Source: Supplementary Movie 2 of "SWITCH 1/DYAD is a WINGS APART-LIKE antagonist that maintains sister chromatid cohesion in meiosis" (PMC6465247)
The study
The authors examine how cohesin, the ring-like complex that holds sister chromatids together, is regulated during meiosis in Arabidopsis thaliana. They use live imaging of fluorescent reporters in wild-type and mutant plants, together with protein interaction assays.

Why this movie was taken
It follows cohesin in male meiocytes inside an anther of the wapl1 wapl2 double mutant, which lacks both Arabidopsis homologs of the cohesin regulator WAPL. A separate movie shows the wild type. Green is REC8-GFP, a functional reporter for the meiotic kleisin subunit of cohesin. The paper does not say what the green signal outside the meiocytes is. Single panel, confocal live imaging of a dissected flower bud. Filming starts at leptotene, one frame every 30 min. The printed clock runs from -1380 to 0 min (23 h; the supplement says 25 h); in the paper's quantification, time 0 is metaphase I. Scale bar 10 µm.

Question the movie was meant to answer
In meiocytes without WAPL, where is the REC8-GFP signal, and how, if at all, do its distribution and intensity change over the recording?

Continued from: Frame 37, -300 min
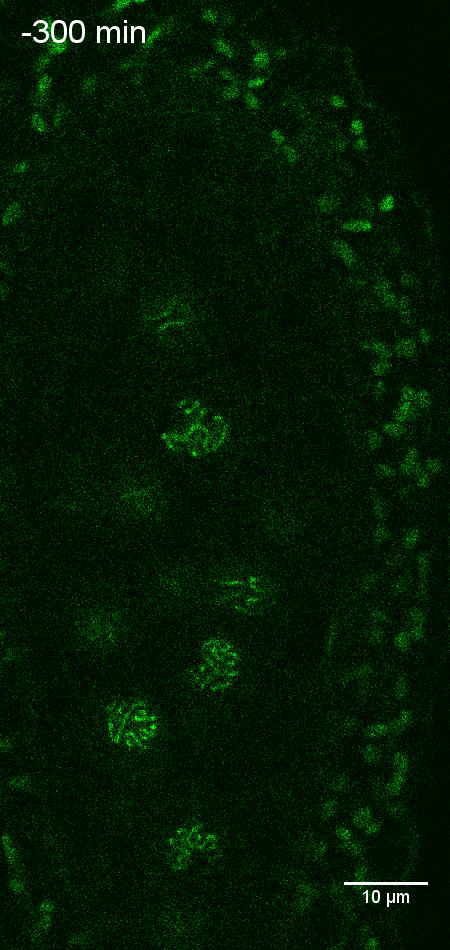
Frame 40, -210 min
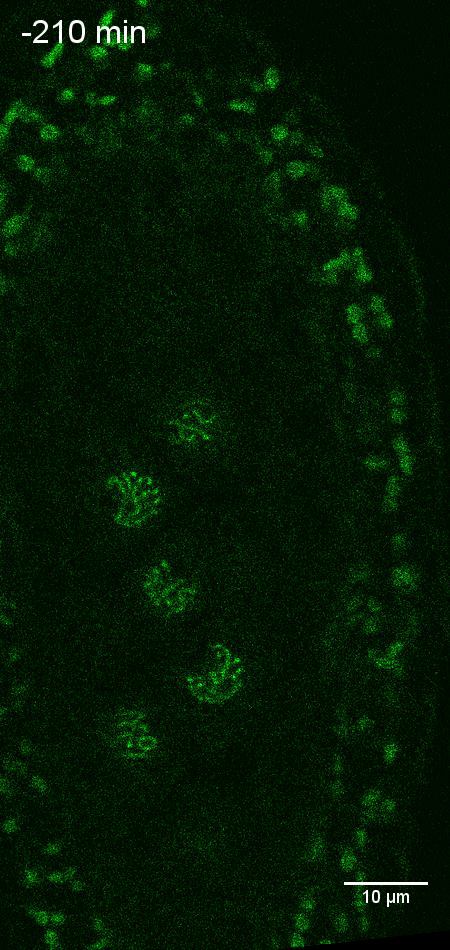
The meiocytes keep REC8 on continuous axes to within 3.5 h of metaphase I, still without obvious diplotene opening or separate condensed bivalents, though their signal has begun to fall. A different section at -240 min shows strands just as distinct in other nuclei, so retention is not confined to a favourable few.

The same five nuclei appear to be in view at -270 and -210 min, with a distinctive plastid cluster in the wall also back in place, so these two sections are probably at nearly the same depth. Yet the axes lie differently: one disc rimmed with dots becomes a fan of strands, and a lower disc becomes a crescent, probably around its nucleolus. Chromosomes or whole nuclei have therefore probably moved, as they do in pachytene of other plants, though a small difference in depth could contribute.

The nuclei as a group lose about a fifth of their signal over that hour, more than the wall plastids do. Bleaching or slow release without WAPL could cause this, and the cytoplasm stays near background. The fall is modest: they keep about two thirds of their plateau, whereas wild-type nuclei in this study are close to background by now. Such late retention fits missing WAPL.

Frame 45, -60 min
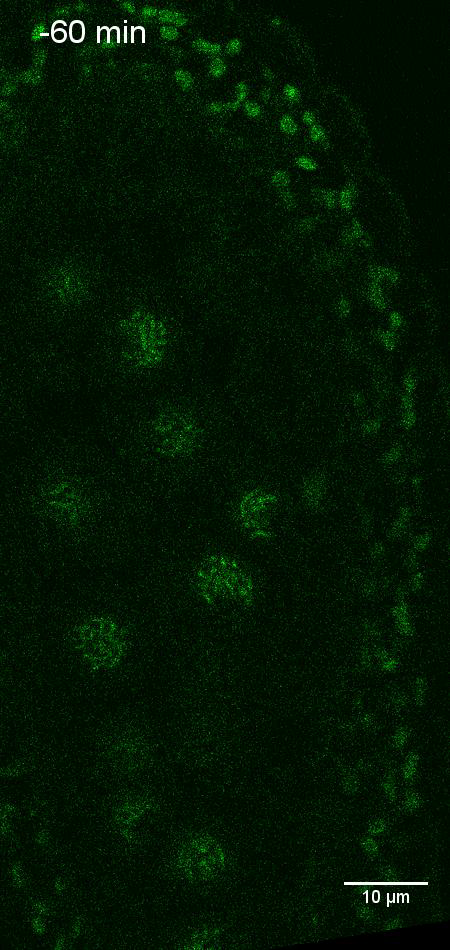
The meiocytes still hold REC8 on thread-like axes an hour before metaphase I, so much of this cohesin has not been stripped from chromosomes during prophase. Until -90 min the same row of nuclei can be followed, with continuous, bright-edged strands against dark gaps. When the section returns to a similar depth, their axes lie in new arrangements: the fan seen at -210 min is a C-shaped bundle by -150 min. This adds some support for chromosomes or nuclei moving.

By -60 min the section has shifted and samples many other meiocytes. Their nuclei remain about 6 µm wide, but the strands look shorter, finer and dimmer, at a little over half of the pachytene signal. Desynapsis on entering diplotene could do this. Part of the dimming continues a slow decline of several hours, from bleaching or partial REC8 loss, and part is probably focal, because the outer wall is dim too. Cytoplasmic signal stays near background. Wild-type nuclei in this study have almost no REC8 left at this time, so the contrast fits missing WAPL.

No separate condensed bivalents are visible. In other work, the double mutant condenses its chromosomes into one or two intertwined masses, so separate bivalents may not be expected here (PMC4102442).

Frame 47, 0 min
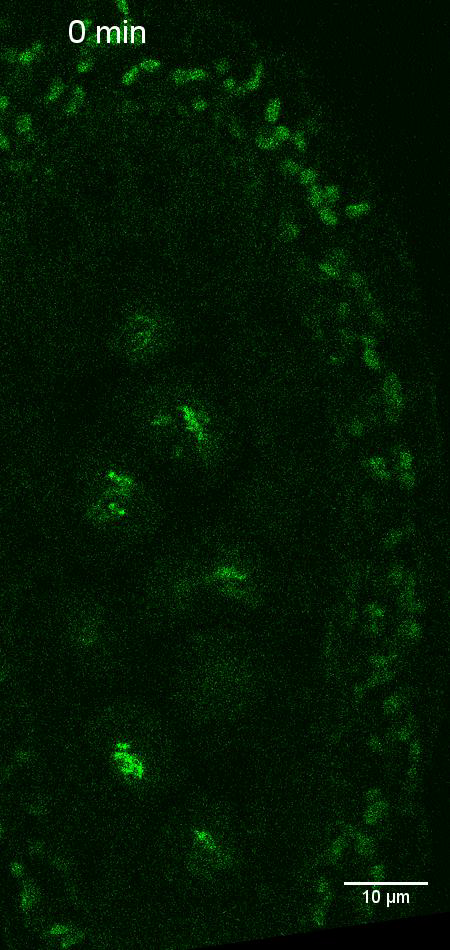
The meiocytes have gone from late prophase to condensed chromosome masses in the last 30 min, and these still carry strong REC8. At -30 min the nuclei hold short strands and specks, and one is a ring with its REC8 at the rim. The wall plastids then barely move, so the same cells can be followed as several collapse into bright bars or clumps 3–5 µm long, probably chromosomes gathered at metaphase I plates. One cell has two bright groups. Five separate bivalents are not resolved in any cell, and in other work this double mutant condenses its chromosomes into one or two intertwined masses (PMC4102442), so two groups need not be unaligned bivalents. The uppermost still looks strand-like and may lag or be cut obliquely.

The brightening probably reflects compaction rather than new REC8: the REC8-bearing area halves while the signal summed over each section hardly changes. A faint halo about 10 µm wide surrounds several clumps, but an equally strong one already surrounded nuclei at -90 and -30 min, so it is mostly out-of-focus light and not evidence of release.

Wild-type meiocytes in this study have only faint REC8 traces left at this time. Strong REC8 on condensed chromosomes therefore fits failed prophase removal without WAPL.

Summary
Before meiosis, cohesin rings closed by REC8 bind sister chromatids and help build chromosome axes. In other work, WAPL opens some rings during prophase, and separase cleaves REC8 at anaphase I. These meiocytes lack WAPL. At -1380 min, their REC8 filled the nucleoplasm as a fine grain around a REC8-free nucleolus. From about -1200 to -960 min, the nucleolus was off-centre in more and more nuclei, with REC8-bearing chromatin gathered opposite, while nuclear REC8 signal rose steadily. Threads were first convincing at -780 min and unmistakable at -630 min, so cohesin had become organised along axes. Smooth, curling threads, probably pachytene, persisted through -360 min to about -90 min, while cytoplasmic signal stayed near background and nuclear signal slowly declined from about -450 min. The strands looked shorter and dimmer at -60 and -30 min. By 0 min, several cells had compacted their chromosomes into bright bars or clumps, probably at metaphase I. The focal plane shifted repeatedly, so many single-nucleus changes are uncertain. Anaphase was not filmed.

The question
The movie answers clearly for location and fairly well for amount. REC8-GFP is nuclear and diffuse-granular at -1380 min, on thread-like axes from about -780 min (clearest at -630 and -360 min), and concentrated on condensed chromosomes at 0 min. Signal per area in the best nuclei roughly doubles between -1200 and -930 min, too much for the modest shrinkage of the nuclei to be the whole cause. It holds a plateau until about -450 min, then falls to roughly two thirds by -210 min and a little over half at -60 min. At 0 min it becomes brighter per area through compaction. The fall may be bleaching, slow release or partly focus. In the study's two wild-type recordings, signal also rises early but drops to about 40% of its peak by -480 min and to near background by about -200 min, with only faint traces at metaphase I. The late retention here therefore fits failed prophase removal without WAPL, as antibody staining of the double mutant also indicates (PMC4102442).

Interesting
First, pachytene-like axes changed arrangement between sections at probably similar depth (-270 to -210 min, then -150 min). Chromosomes or whole nuclei may be moving, perhaps pulled through the nuclear envelope. Confidence is low to moderate. Fast z-stacks with envelope and telomere markers, with and without cytoskeletal drugs, would test it.

Second, nuclear REC8 slowly fell from about -450 min even without WAPL. At matched depth it lost about a third between -540 and -120 min, about twice the loss of the wall plastids. It could be bleaching of GFP, or a slower release that does not need WAPL. That the fall exists is moderately sure; its cause is not. Sparser imaging, a stable nuclear GFP control and non-cleavable REC8 would help separate these.

Third, the meiocytes passed from strands at -30 min to compact bars at 0 min, with no separate bivalents seen. Retained cohesin may keep the chromosomes stuck together, since in other work they condense into one or two intertwined masses (PMC4102442), or 30-min sampling missed the step. Imaging every 2–3 min with histone and tubulin markers, in mutant and wild type, would tell.

